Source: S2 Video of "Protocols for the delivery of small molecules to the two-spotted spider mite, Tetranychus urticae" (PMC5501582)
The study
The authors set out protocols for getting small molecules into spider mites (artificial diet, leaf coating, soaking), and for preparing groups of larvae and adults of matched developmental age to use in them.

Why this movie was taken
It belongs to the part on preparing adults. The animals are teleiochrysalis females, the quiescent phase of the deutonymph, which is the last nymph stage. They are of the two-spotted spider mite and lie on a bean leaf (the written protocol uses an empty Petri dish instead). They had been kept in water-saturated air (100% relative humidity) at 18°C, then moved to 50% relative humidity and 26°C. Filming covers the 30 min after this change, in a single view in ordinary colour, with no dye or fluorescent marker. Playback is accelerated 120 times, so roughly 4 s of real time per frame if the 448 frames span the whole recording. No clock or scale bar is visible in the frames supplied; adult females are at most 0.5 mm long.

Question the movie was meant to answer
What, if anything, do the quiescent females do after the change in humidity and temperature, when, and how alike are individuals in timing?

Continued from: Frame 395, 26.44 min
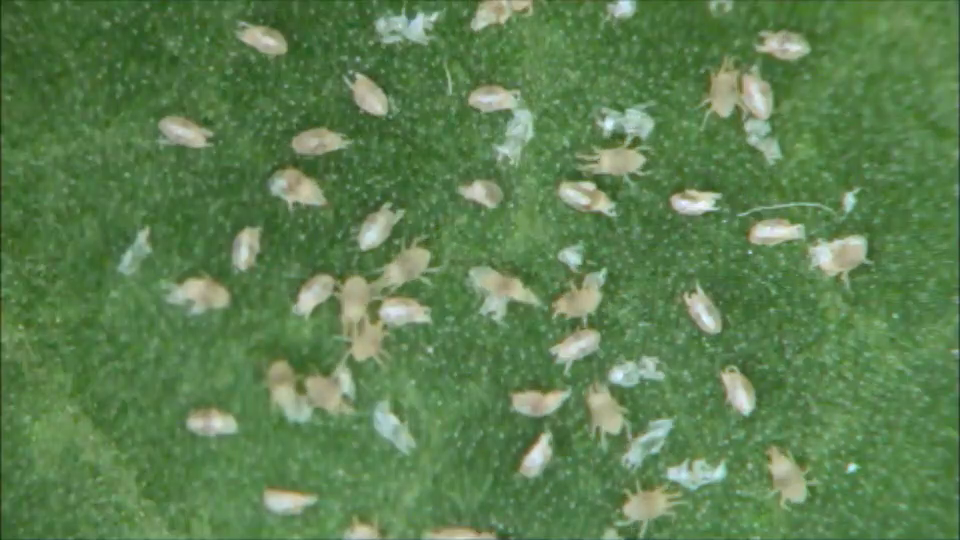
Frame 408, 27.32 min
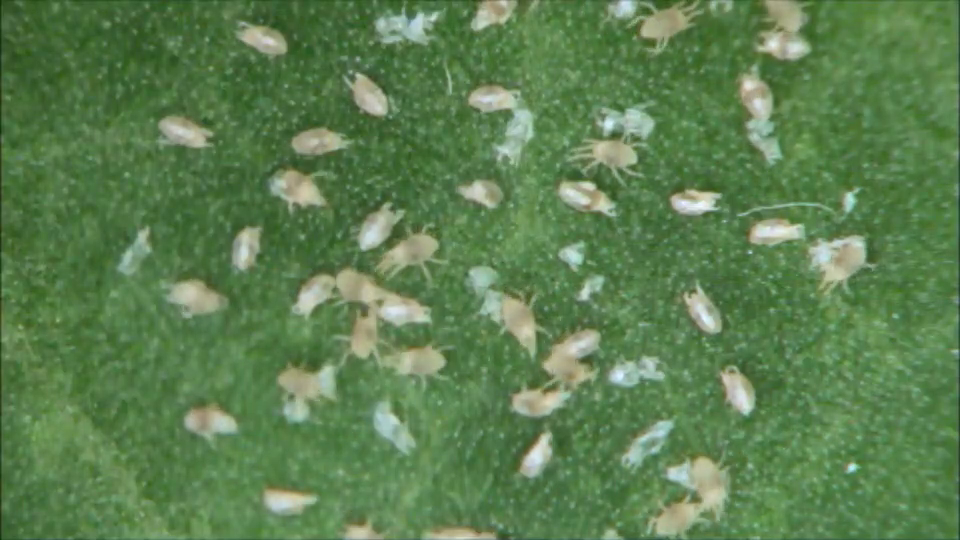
The two longest-delayed females near the centre finally leave their skins, while new splits open at upper right. The bent female pulls away from her second piece between about 26.58 and 26.71 min, then within seconds reaches a silvery neighbour and climbs around her, so the trailing piece, not weak legs, was probably the last restraint. The central female turns and strains against her skin, then steps clear by about 27.2 min, some 21 minutes after starting. Two pale pieces stay close together where she lay, again fitting a skin split into front and rear parts and anchored to the leaf. An adult passing at about 27.05 min makes contact a possible nudge.

At upper right, two neighbouring silvery females, one of them the upper of the touching pair, show bands across their backs by about 26.7 min, both wider by 27.3 min. Both had been touched by adults within the previous minute or so. Touch may have helped, but the upper pair member had been climbed over eight minutes earlier without splitting, so coincidence is as likely.

At lower left, the visitor walks off while the resident keeps swinging beside her two lumps; the split neighbour to her left bares more tan. Most intact females do not change, even where touched.

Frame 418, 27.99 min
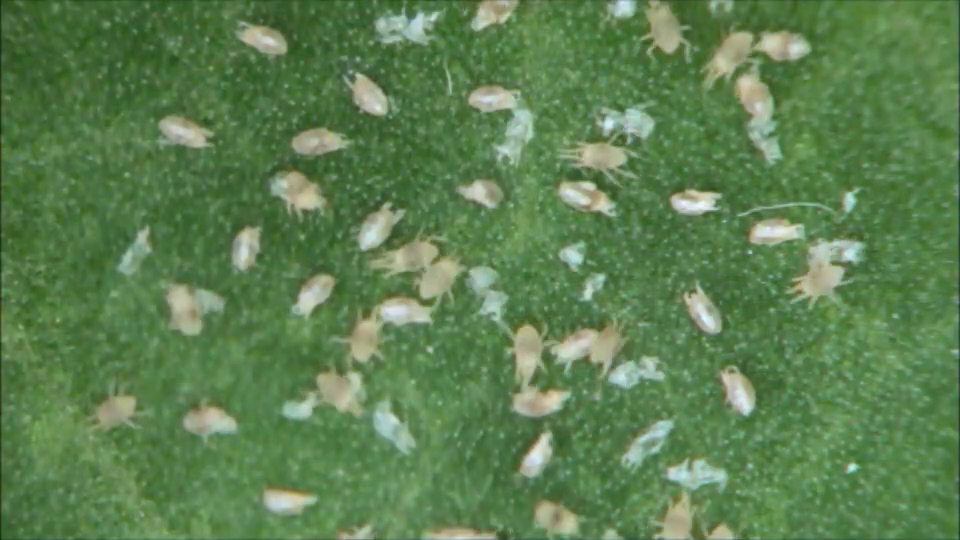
The far-right female completes ecdysis and a female at left makes her decisive move, so late starters are still emerging almost 28 minutes after the change. The far-right female swings her tan body against whitish skin until about 27.85 min. By 27.99 min she stands just beyond it, legs spread, with the husk left in place, between five and six minutes after her first tan band. This fits the earlier pattern of slow loosening, then a quick exit once the legs can grip. The left female, tan since about 21 min, turns across her old axis by 27.99 min and bares her body beside a pale lump. The lower-left female keeps swinging between her two lumps and is not clearly free.

At upper right, the two newly split females widen their tan bands as the silvery halves move apart, without walking yet.

One freed adult walks about six body lengths past the lower-left female in under 40 seconds. Another climbs off a silvery neighbour, visits the central husks and turns back; that neighbour stays intact. Many others also remain quiescent, so readiness still seems to differ widely.

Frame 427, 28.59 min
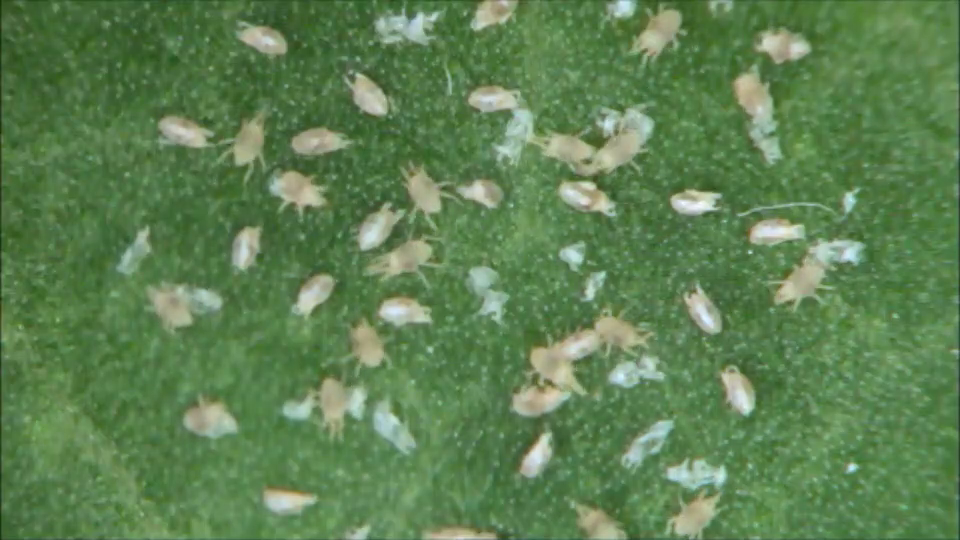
Dispersal by freed adults dominates this interval, while slow and newly split females keep working at their skins. The lower-left female now stands with legs spread between her two pale pieces, apparently bare or nearly so, but she has not stepped away, so I cannot confirm release. The left female swings off her former axis but still touches her lump, probably flexing to work free the last skin. The far-right female turns and edges farther from her husk, which confirms her release. At upper right, both recently split females turn largely tan and push out legs, and the neighbour left of the lower-left female also shows legs on both flanks.

One adult walks about six body lengths up the left side, passing the left female at about 28.2 min without freeing her. Another walks in from upper right, pauses over an old husk and meets a standing adult by 28.5 min, who shifts aside. Below the centre, an adult turns and climbs against a silvery female already touched by another; she stays intact. Touch gives her no visible prompt, and many others remain quiescent.

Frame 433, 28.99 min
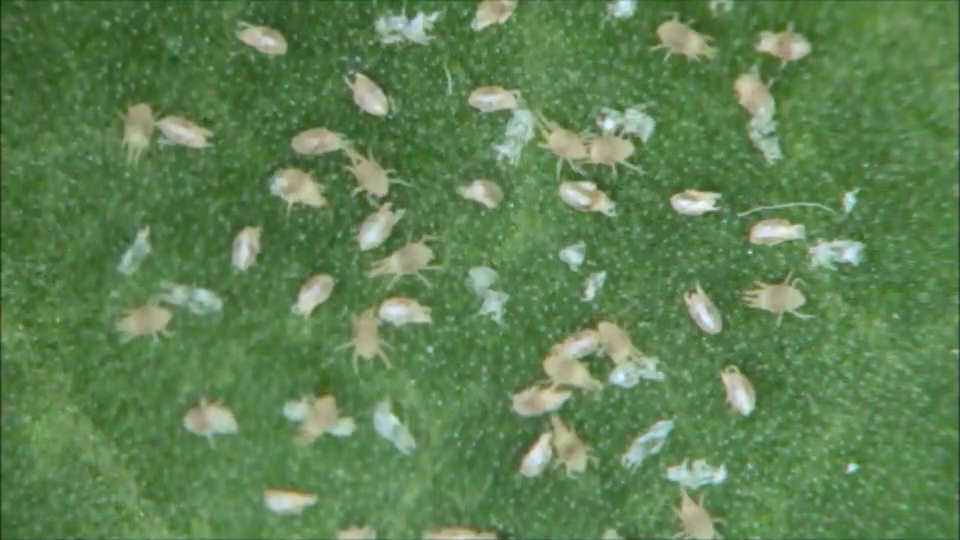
The left female completes ecdysis, so emergence continues almost to the end of the half hour. She works against her skin with little net movement until about 28.8 min, then moves off within roughly ten seconds and stands clear by 28.99 min. Her husk stays in place and now shows as two linked pieces, probably the front and rear halves that had been partly hidden beneath her. This again fits slow loosening followed by a quick exit.

The lower-left female only turns between her two lumps, so at least one piece may still hold her. Above the left female, another partly emerged female, tan with legs out, still has a whitish cap at one end and barely progresses.

Freed adults keep walking. One loops around a silvery female at upper left, while others reach silvery neighbours left of and below the centre. None of these neighbours visibly splits, and many females remain quiescent, so shared air and touch have not synchronised them.

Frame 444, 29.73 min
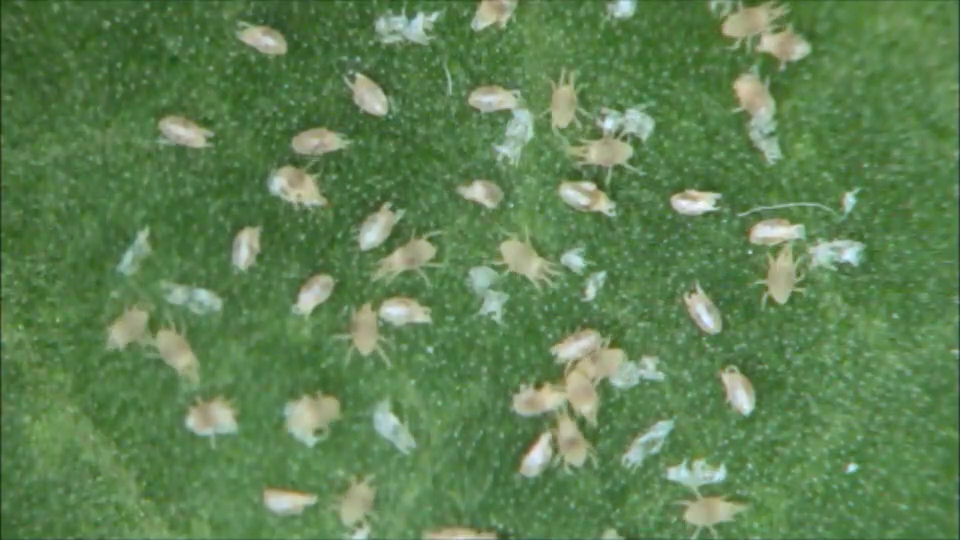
Ecdysis is still unfinished as the half hour closes: freed adults explore while others work at their skins. At the lower edge, where tan body and legs had lain half out of view beside whitish skin since about 22 min, only a pale fragment remains. A tan female enters from there after 29.5 min, so she has probably left that husk, though her exit was outside the view. The lower-left female twists over her two lumps and the capped female above left flexes, yet neither walks clear, so attached skin probably still restrains them. The two upper-right females and the lower-left female's neighbour, all split within the last four minutes, wave freed legs but stay in their skins.

One adult brushes a silvery female near the centre at about 29.4 min, then walks to the central husks; another passes the newly freed left female, who shifts aside. Below the centre, adults climb around a silvery female who stays intact.

Roughly 20 females still look silvery and intact. The change was followed by a staggered wave from about 6 min, probably reflecting differing readiness, but without an unchanged control the movie cannot prove cause.

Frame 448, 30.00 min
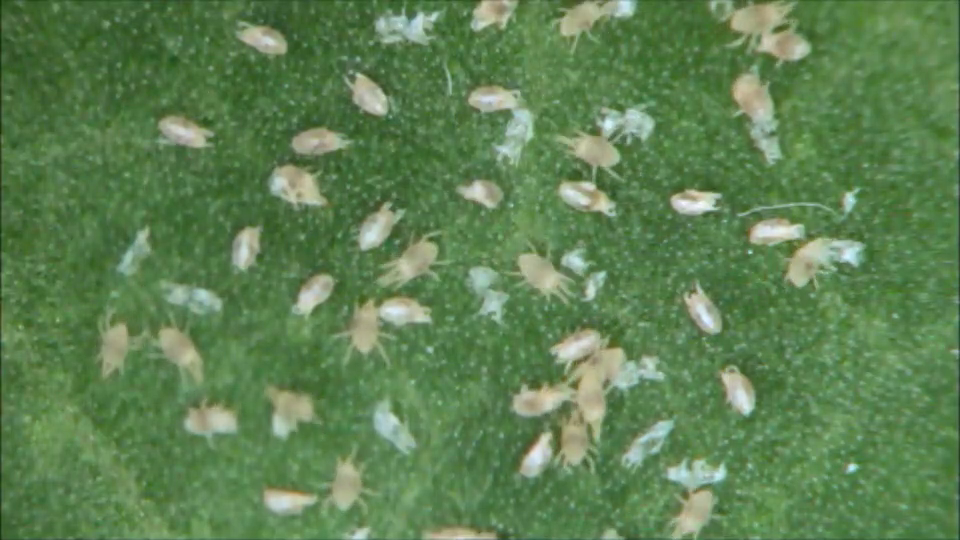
The recording ends with the group still split, as the freed adults explore and no further female clearly completes ecdysis. The lower-left female swings her tan body across to the other side within the last 15 seconds, but a whitish piece stays against her, so attached skin probably still holds her, some 26 minutes after she first shifted. The capped female above left barely changes. The two upper-right females, the lower-left female's neighbour and the tan-bodied one below the centre also remain part way out. The adult at the lower edge walks about half a body length farther in while the pale fragment stays put, as an anchored husk would.

Other adults turn and walk. Near the centre one touches a husk and turns back, at right another climbs against one, and a third walks toward the top edge. Roughly 20 females remain silvery and intact.

So within 30 minutes about half the group responded, starting individually from about 6 min. About 15 are free and at least six part way out. Most timed moults took four to eight minutes, but early starters were among the slowest, one finishing in 21. The change probably releases ready females, but differing readiness keeps timing loose.

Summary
Each quiescent female is a nearly finished adult inside the silvery, air-backed deutonymph cuticle. Surface water evaporated by about 2 min. One female shifted slightly from about 4 min, and the first clear body changes came at about 6 min. Emergence then followed a repeated sequence. Many females whitened for one to three minutes; a line opened across the middle of the back and widened into a band of tan adult cuticle; legs came out at the flanks; the front and rear pieces of skin were worked off, probably with muscle contraction and fluid pressure; and the adult walked away from a husk left on the leaf. The first exits came at about 16.4 to 16.6 min, and more followed at 18 to 22 min. Slower females worked off the remaining skin, and exits continued to about 29 min. New splits were still opening at 26 to 27 min. By 30 min about 15 of 42 females were free (two at the edges of the view), at least six were partly emerged, and about 20 still looked intact.

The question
Partly answered. The movie shows clearly that about half the quiescent females begin or complete the adult moult within 30 min of the change. Individuals are only loosely alike. Visible starts range from about 6 to nearly 27 min. Most timed moults took four to eight minutes from the first visible change to leaving the skin, but one took about 12, the central female about 21, and two others were unfinished after about 16 and 26. Full synchrony is not reached in this window. Without an unchanged control, the movie cannot prove that the change caused emergence, nor separate drying from warming. A companion movie helps a little: eggs held at 26°C throughout began to hatch about 20 min after water was removed, also one by one, so a delayed wave can follow water removal without warming, at least in eggs and also without a control.

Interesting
First, whitening may forecast the split. In 13 of 18 females whose first change could be timed, the body became whiter beforehand than in any of nine females that stayed intact. The air gap, known to form about two hours before ecdysis [PMC10391926], may widen just before the skin cracks; tilting of a straining body is an alternative. Confidence is moderate. Test with fixed diffuse light and higher magnification.

Second, three of the first starters (the rounded, central and lower-middle females) were among the slowest to finish, and the last attached skin, rather than weak muscles, seems to hold such females. Awkward posture or skin not yet dry and brittle could explain both. Confidence is low to moderate. Compare emergence on smooth and rough surfaces and at several humidities.

Third, touch is probably not a strong trigger: several silvery females climbed over or touched for minutes stayed intact. Two upper-right females, however, split within about a minute of contact, while a neighbour that had not been touched split at about the same time. Males drum on the female's back and then pull off her skin [PMC10391926], so a weak or delayed effect of touch remains possible. Test with isolated females and females stroked with a fine hair.

Finally, the three darkest, wettest females at 0.00 min all look intact at 30.00 min. With about half the group intact, this would happen by chance about one time in ten, so it is only a hint that residual water delays emergence.

